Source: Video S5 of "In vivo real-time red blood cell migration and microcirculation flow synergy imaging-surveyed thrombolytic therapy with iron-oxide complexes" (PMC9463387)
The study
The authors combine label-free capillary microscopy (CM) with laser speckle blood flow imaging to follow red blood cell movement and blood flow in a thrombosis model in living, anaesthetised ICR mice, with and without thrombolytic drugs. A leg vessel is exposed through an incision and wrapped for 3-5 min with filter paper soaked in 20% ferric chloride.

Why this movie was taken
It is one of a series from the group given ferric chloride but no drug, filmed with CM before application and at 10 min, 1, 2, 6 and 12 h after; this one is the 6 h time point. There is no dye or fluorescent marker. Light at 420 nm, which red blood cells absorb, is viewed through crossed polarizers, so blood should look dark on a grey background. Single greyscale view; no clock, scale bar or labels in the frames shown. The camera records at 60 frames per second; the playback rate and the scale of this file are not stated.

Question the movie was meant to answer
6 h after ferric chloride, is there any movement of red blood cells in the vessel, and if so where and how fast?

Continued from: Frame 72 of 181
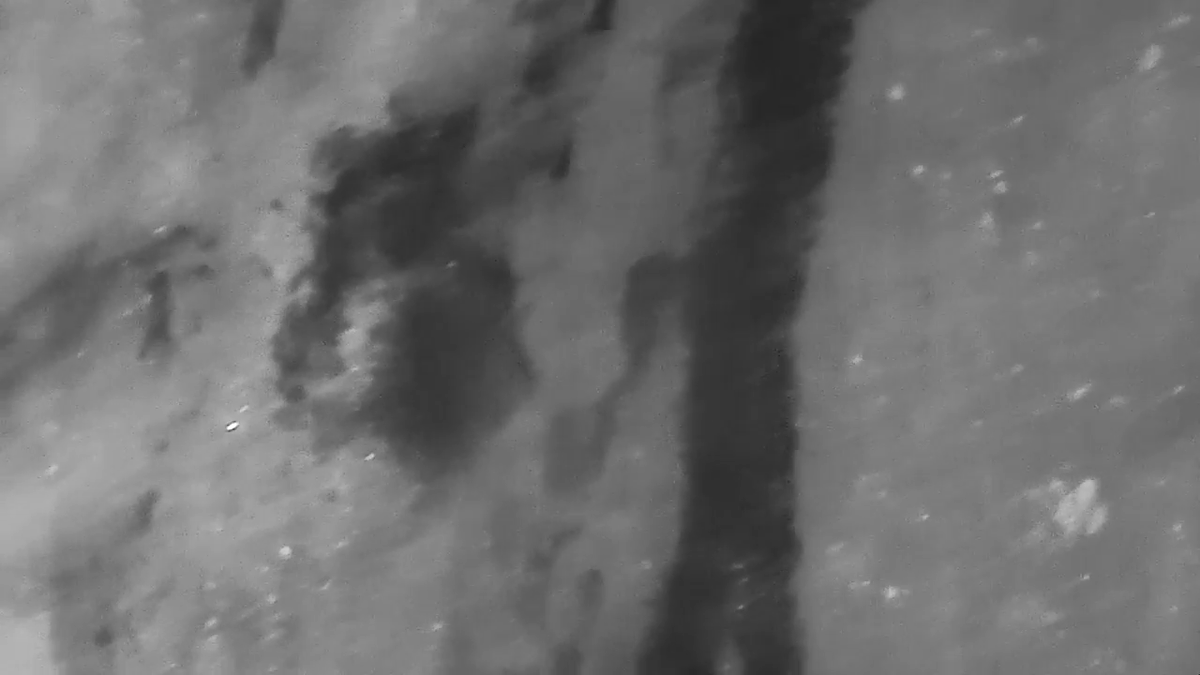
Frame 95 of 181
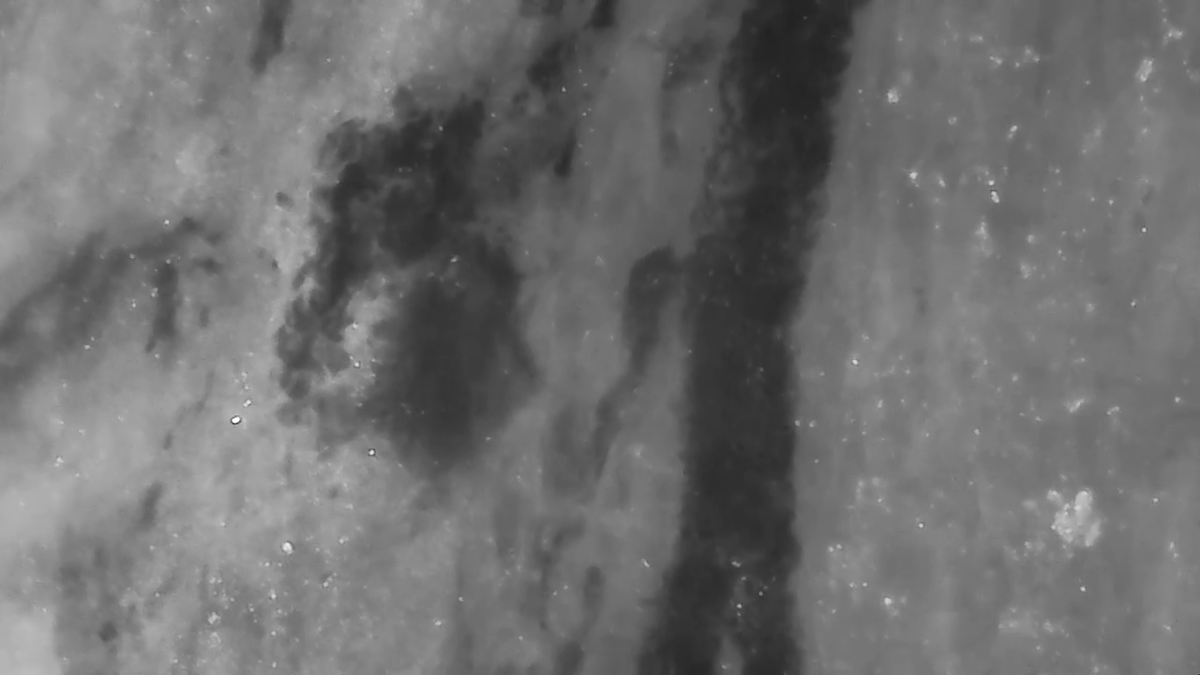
The pull on the limb dies away within a few frames, and after one small shift of about a tenth of the vessel's width the tissue enters its longest rest so far, yet the red cells still show no movement of their own. The small settling is uneven, largest in the tissue beyond the vessel, so the soft tissue is probably relaxing after the stretch.

With blur gone, the main column looks faintly mottled rather than uniform, and along its upper margin facing the patch a thinner, scalloped layer of dark material stays in place, possibly red cells held against the wall. Through the rest the mottling stays within about one per cent of the vessel's width of its place on the wall. In the series' movie taken before ferric chloride, by contrast, the pattern inside the dark vessel changes from frame to frame while the tissue beside it does not, so persistence here does argue for stalled red cells. No cluster or gap passes these landmarks, and the side branch neither empties nor refills. A pale cleft appears at the vessel's broad lower end, as where two vessels join. The rounded lump and the small clumps along the patch's edge persist through every sharp view, so they are real and probably bound in clot. Fine or fast flow deep in the column could still escape detection.

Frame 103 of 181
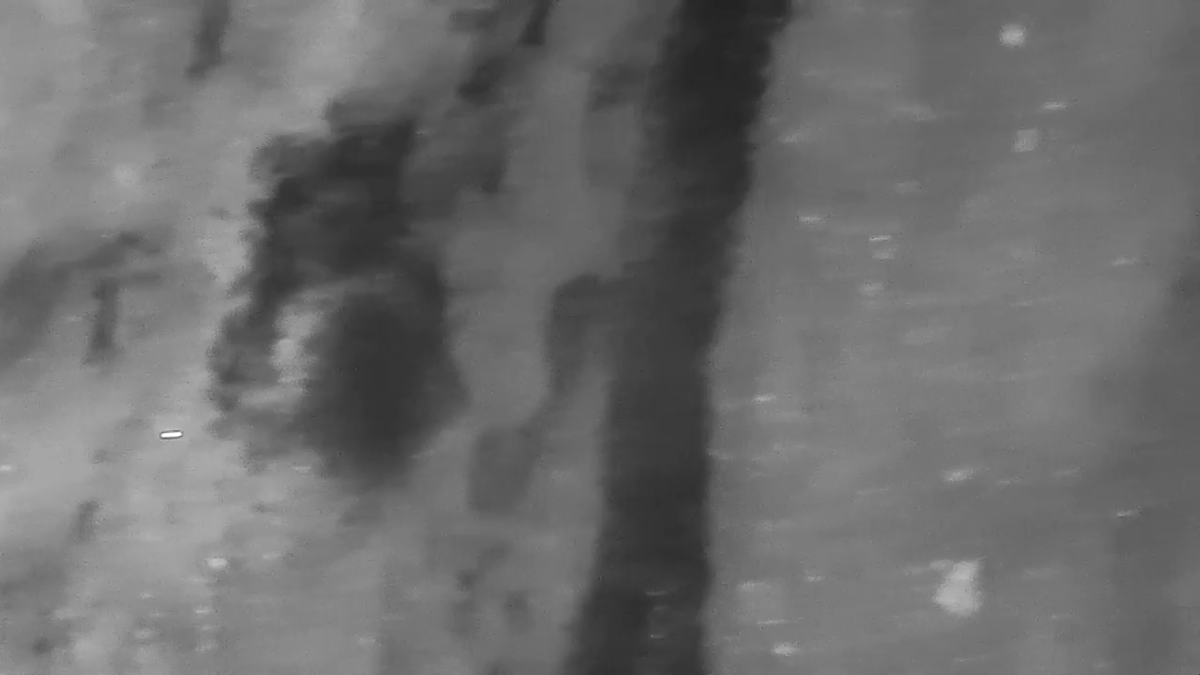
The rested limb is pulled again, this time in two phases, and the red cells still show no movement of their own. First the tissue beyond the main vessel slides along the vessel axis by roughly half the vessel's width, while the tissue beside the ragged patch hardly moves. Then everything is swept across the axis, still farthest on the far side. This graded shear is the strongest sign yet that soft tissue is being stretched from that side. Breathing or muscle pulling on the exposed limb is probable; a simple stage slide would move all of it equally.

The wall lies in the middle of this shear, so the sliding tissue beside it could be mistaken for flow. Yet the flecks over the lower vessel shift about as far along the axis as the side branch's attachment, and no gap or cluster slips past them. The side branch stays filled and the patch keeps its lobes, as cohesive clot would under strain. The final blur hides the column's mottling, so stasis remains likely rather than proven.

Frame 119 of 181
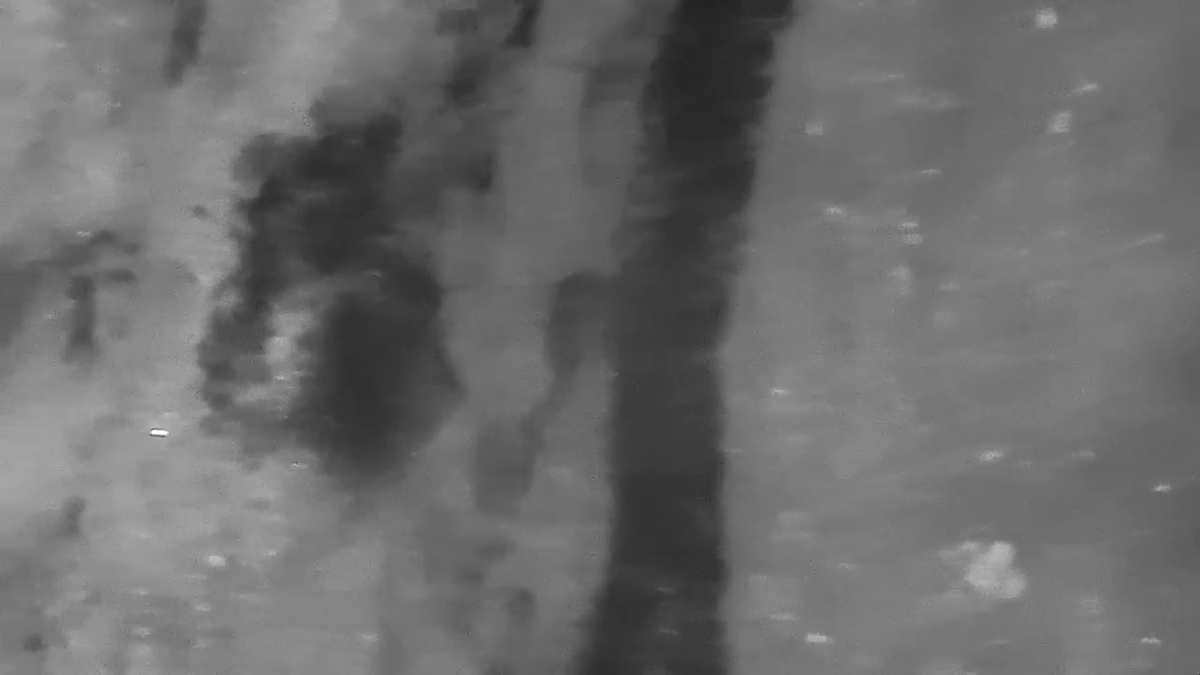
The soft tissue of the limb finishes its sweep toward the patch side, rests briefly and is then pulled the opposite way, while the red cells still show no movement of their own. The sweep continues for about another half of the main vessel's width, in two strokes separated by a momentary pause, and carries vessel, patch and surface specks together. The return pull is graded: tissue beyond the main vessel moves farthest and also slides along its axis, the vessel moves less, and the patch least. The gap between patch and vessel therefore widens by about a fifth of the vessel's width, so the tissue is being stretched. A rigid stage drift cannot do this; breathing, muscle or handling of the exposed limb could.

During the short, sharp rest, no gap or cluster passes along the main column, and the side branch stays filled. The patch keeps its lobes, rounded lump and pale gap through both strokes, as cohesive clot would. Stasis gains a little support, but the rest is brief and the blurred strokes could still hide flow.

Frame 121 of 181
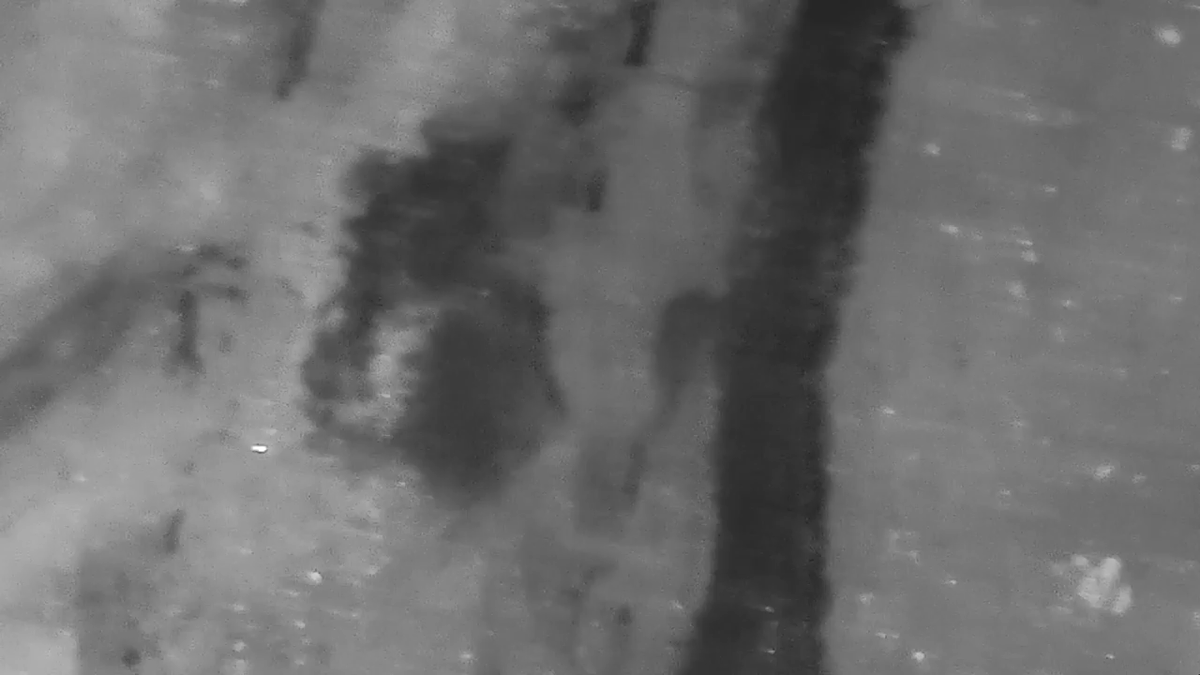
The limb is still being pulled away from the patch side, and the red cells ride with it, showing no flow of their own. Over two frame steps, main vessel, side branch, ragged patch and surface specks all shift by about one vessel width, mostly across the vessel axis. Unlike the graded start of this pull, the shift is now nearly equal on both sides and the gap between patch and vessel hardly changes. The slack has probably been taken up, so the tissue moves as a block. The upper end moves slightly farther, which could be slight rotation or row-by-row readout.

As blur lessens, a thin dark strand at the side branch's tail separates from a fainter blood-filled area beside it. This is probably recovered sharpness rather than red cells arriving. The column's scalloped margin and the patch's lobes survive the jolt. Stasis remains likely, but this brief, partly blurred stroke cannot exclude hidden flow.

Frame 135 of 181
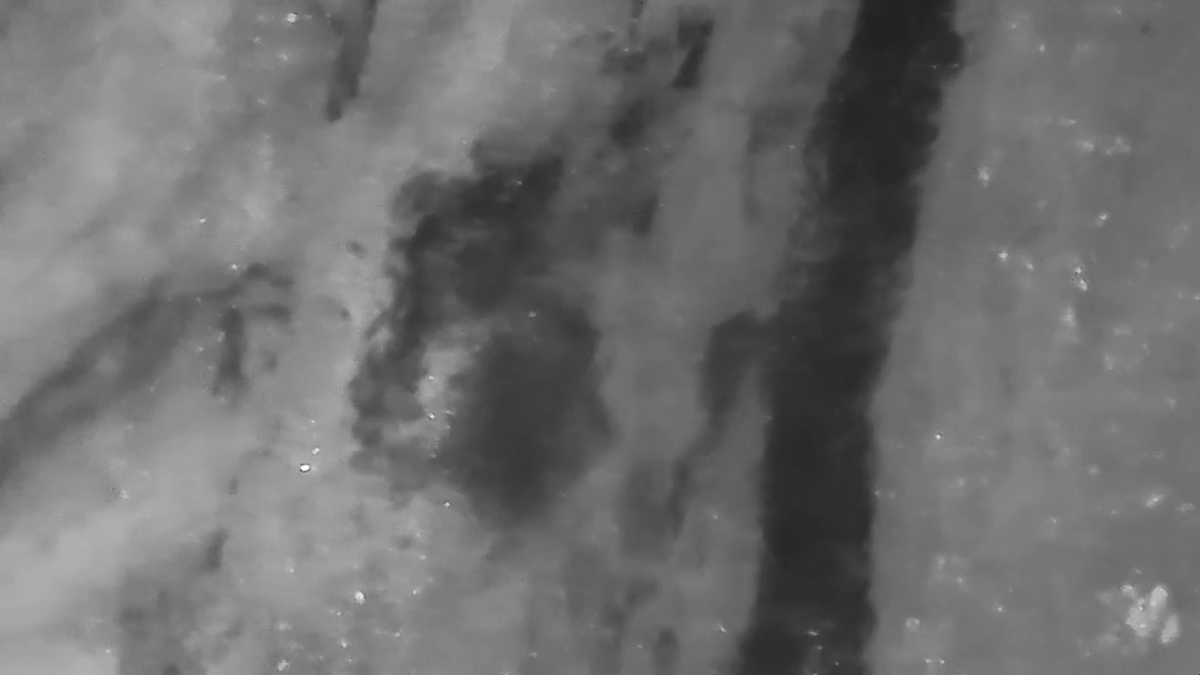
The limb tissue goes through another slide, pause and pull, and the red cells still show no movement of their own. As the sideways pull fades, the tissue beyond the main vessel slides along the vessel axis by nearly half the vessel's width in two short bouts, while the ragged patch moves about half as far, so the soft tissue shears again. After a brief near-still phase the far side moves first, and then patch and vessel are swept across too, away from the patch side. This is the second large sweep in that direction in a row, so the tissue is not simply swinging to and fro; breathing, muscle and handling all remain possible drivers.

The pause is the useful test. The main column's mottling and scalloped margin stay fixed, the side branch and its thin tail remain filled, and no gap or cluster passes along them. The patch's rounded lump and marginal clumps return unchanged, consistent with clotted blood. Stasis gains a little support, though fine or deep flow could still escape detection.

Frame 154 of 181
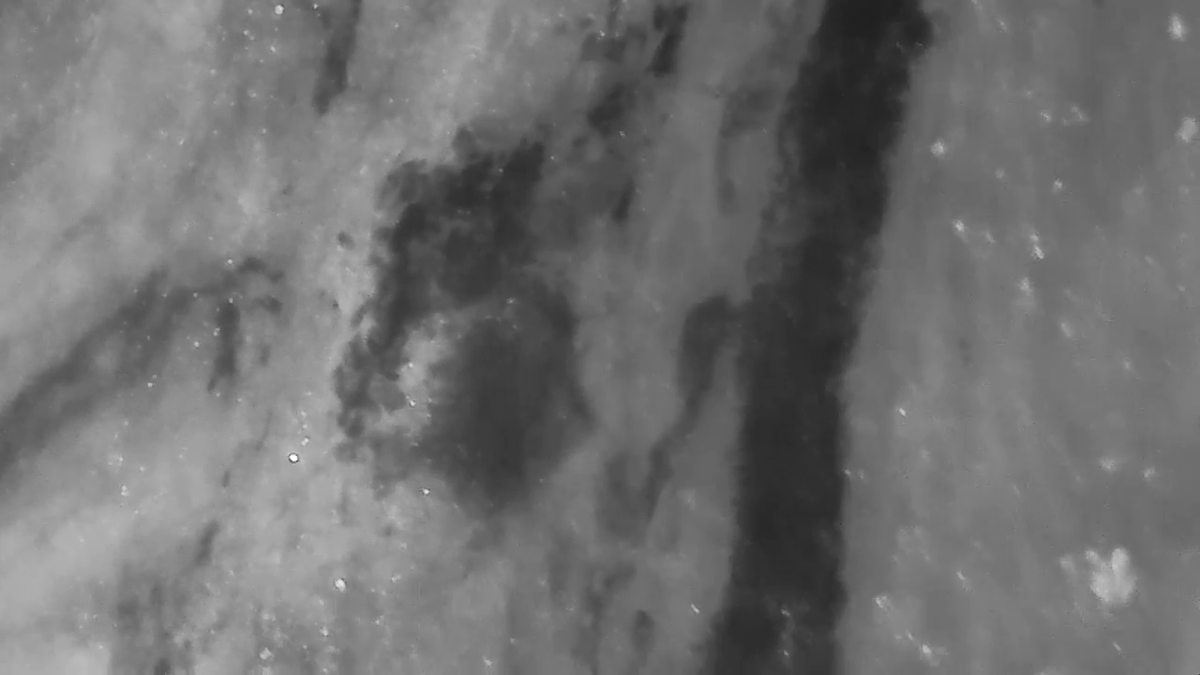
The limb tissue repeats its rest, sweep, rest and slide, and the red cells still show no movement of their own. After a short pause, the tissue beyond the main vessel shifts toward the patch side by about a quarter of the vessel's width, while the vessel and patch move less. The gap between vessel and patch narrows slightly, so soft tissue stretched earlier is probably relaxing. After a longer rest, the far side begins another slide along the vessel axis, fading toward the patch. The sweeps differ in size and spacing, so they do not establish a body rhythm, though the grading from far side to patch again shows soft tissue being pulled.

The rest is a good test because the tissue is nearly still and sharp. The main column's mottling and the pale-centred loop in its scalloped margin hold their positions on the wall, and the side branch and its tail stay filled. The patch's lobes also persist, as clot would. Red cells held in stagnant or clotted blood remain the best explanation, though rapid flow of unresolved cells deep in the column is not excluded.

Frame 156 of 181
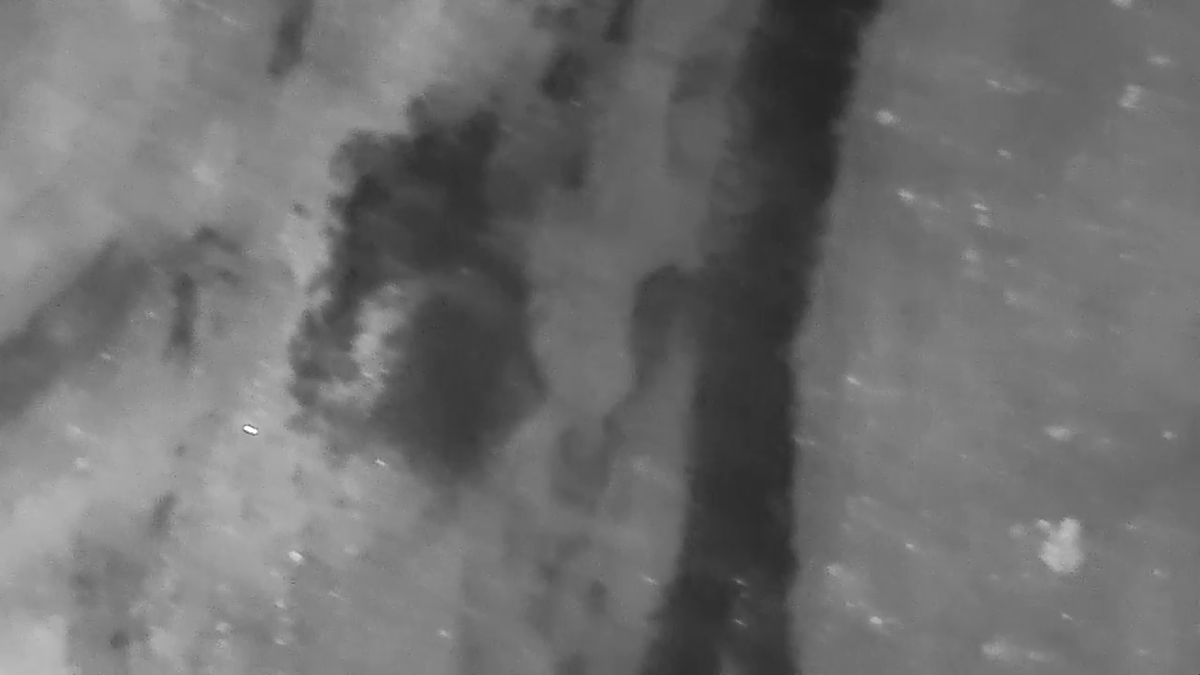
The limb tissue is now swept diagonally, toward the patch side and along the main vessel, and its red cells travel with it rather than flowing. The slide that was starting on the far side has spread to everything. The first step is nearly equal throughout, and the second is larger and turns more across the vessel. Vessel, side branch, patch and surface specks shift by about half the vessel's width in total, the far side only slightly more, so little stretching accompanies this stroke. With so even a shift, a movement of the whole limb or stage would look the same as a breath or muscle tug.

The side branch stays filled and attached, and the patch keeps its lobes and pale gap, as cohesive clot would. Motion blur hides the patch's rounded lump and the column's mottling, so hidden flow cannot be tested here. The movement also brings the pale cleft back into view at the vessel's broad lower end. That breadth is a fork: the series' 2 h movie of the same field shows two dark vessels joining there. Stasis remains likely, without new support.

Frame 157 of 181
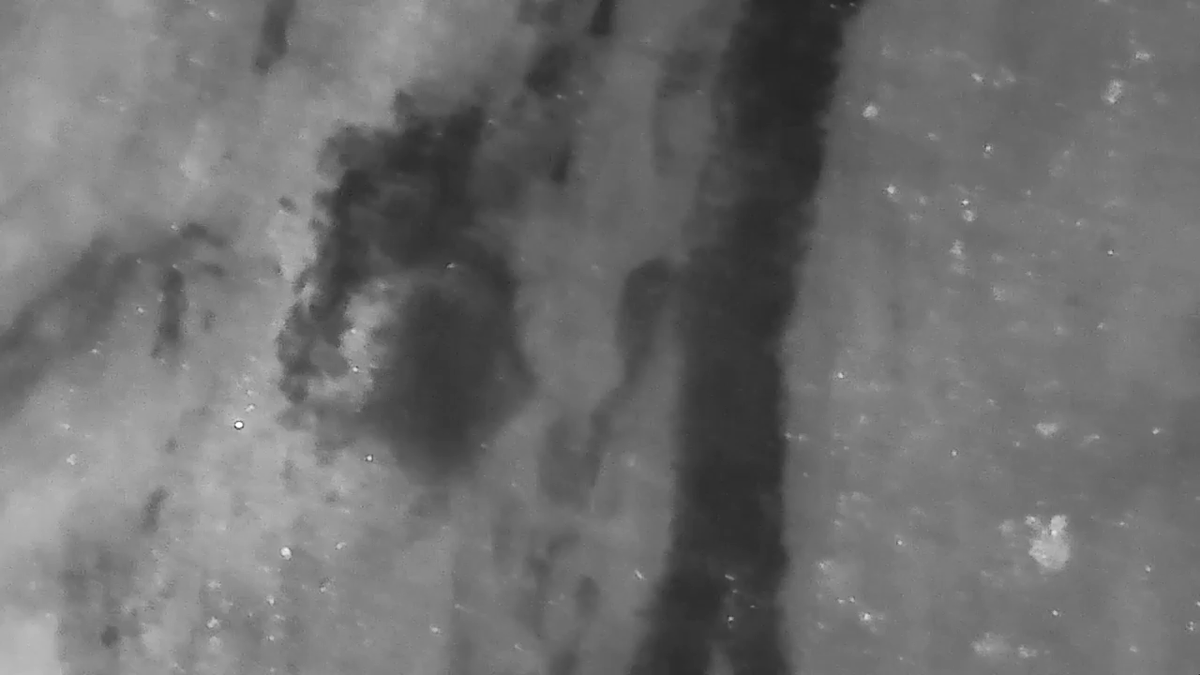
The sweep of the limb tissue is slowing, and the red cells still move only with it. Vessel, side branch, patch and surface specks all shift toward the patch side by about an eighth of the main vessel's width, with only a slight slide along its axis. Both sides move almost equally, so the tissue is hardly stretching. The upper part shifts somewhat farther than the lower, as row-by-row readout of a slowing movement could produce, although mild shear would look similar.

As blur lifts, the patch's rounded lump, marginal clumps and pale gap return in their former arrangement, so the jolt did not disperse its red cells; clot is the probable reason. The side branch and its thin tail remain filled. The pale cleft at the vessel's lower end persists between two dark limbs, strengthening the case for a joining branch over leaked blood. No gap or cluster slips along the main column, but one step cannot exclude hidden flow.

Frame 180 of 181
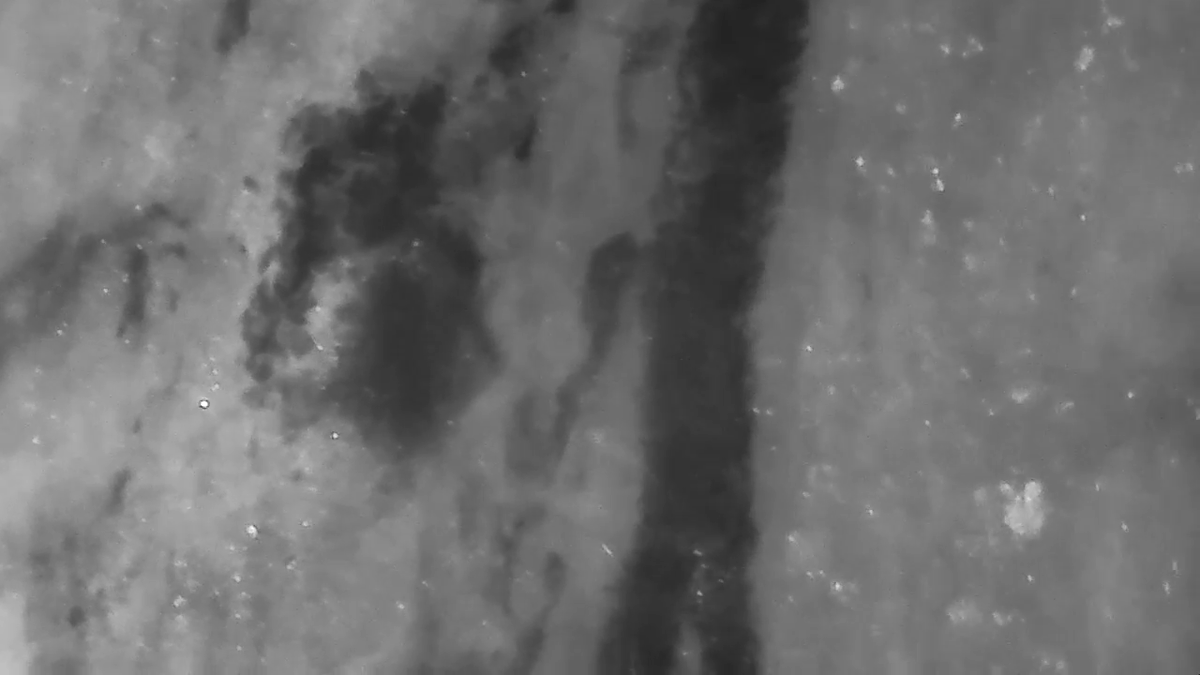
The limb rests, is swept toward the patch side, recoils, and is swept again, and the red cells still show no movement of their own. In the first sweep the tissue beyond the main vessel moves farthest. As it recoils, that tissue also slides along the vessel axis, while the patch shifts much less. This again fits soft tissue being stretched. These smaller sweeps follow each other after only a few frames, much closer together than the earlier large ones, so the motion has no steady rhythm and its driver stays open.

At the end, the flecks over the lower vessel and the side branch's attachment have moved almost equally, with no cluster or gap slipping past them. The side branch, its tail and the pale cleft persist, and the patch keeps its lobes and lump. The movie's answer at 6 h is therefore no resolvable red-cell flow and no measurable speed, probably from clot or stagnant blood; fast or fine flow deep in the column remains unexcluded.

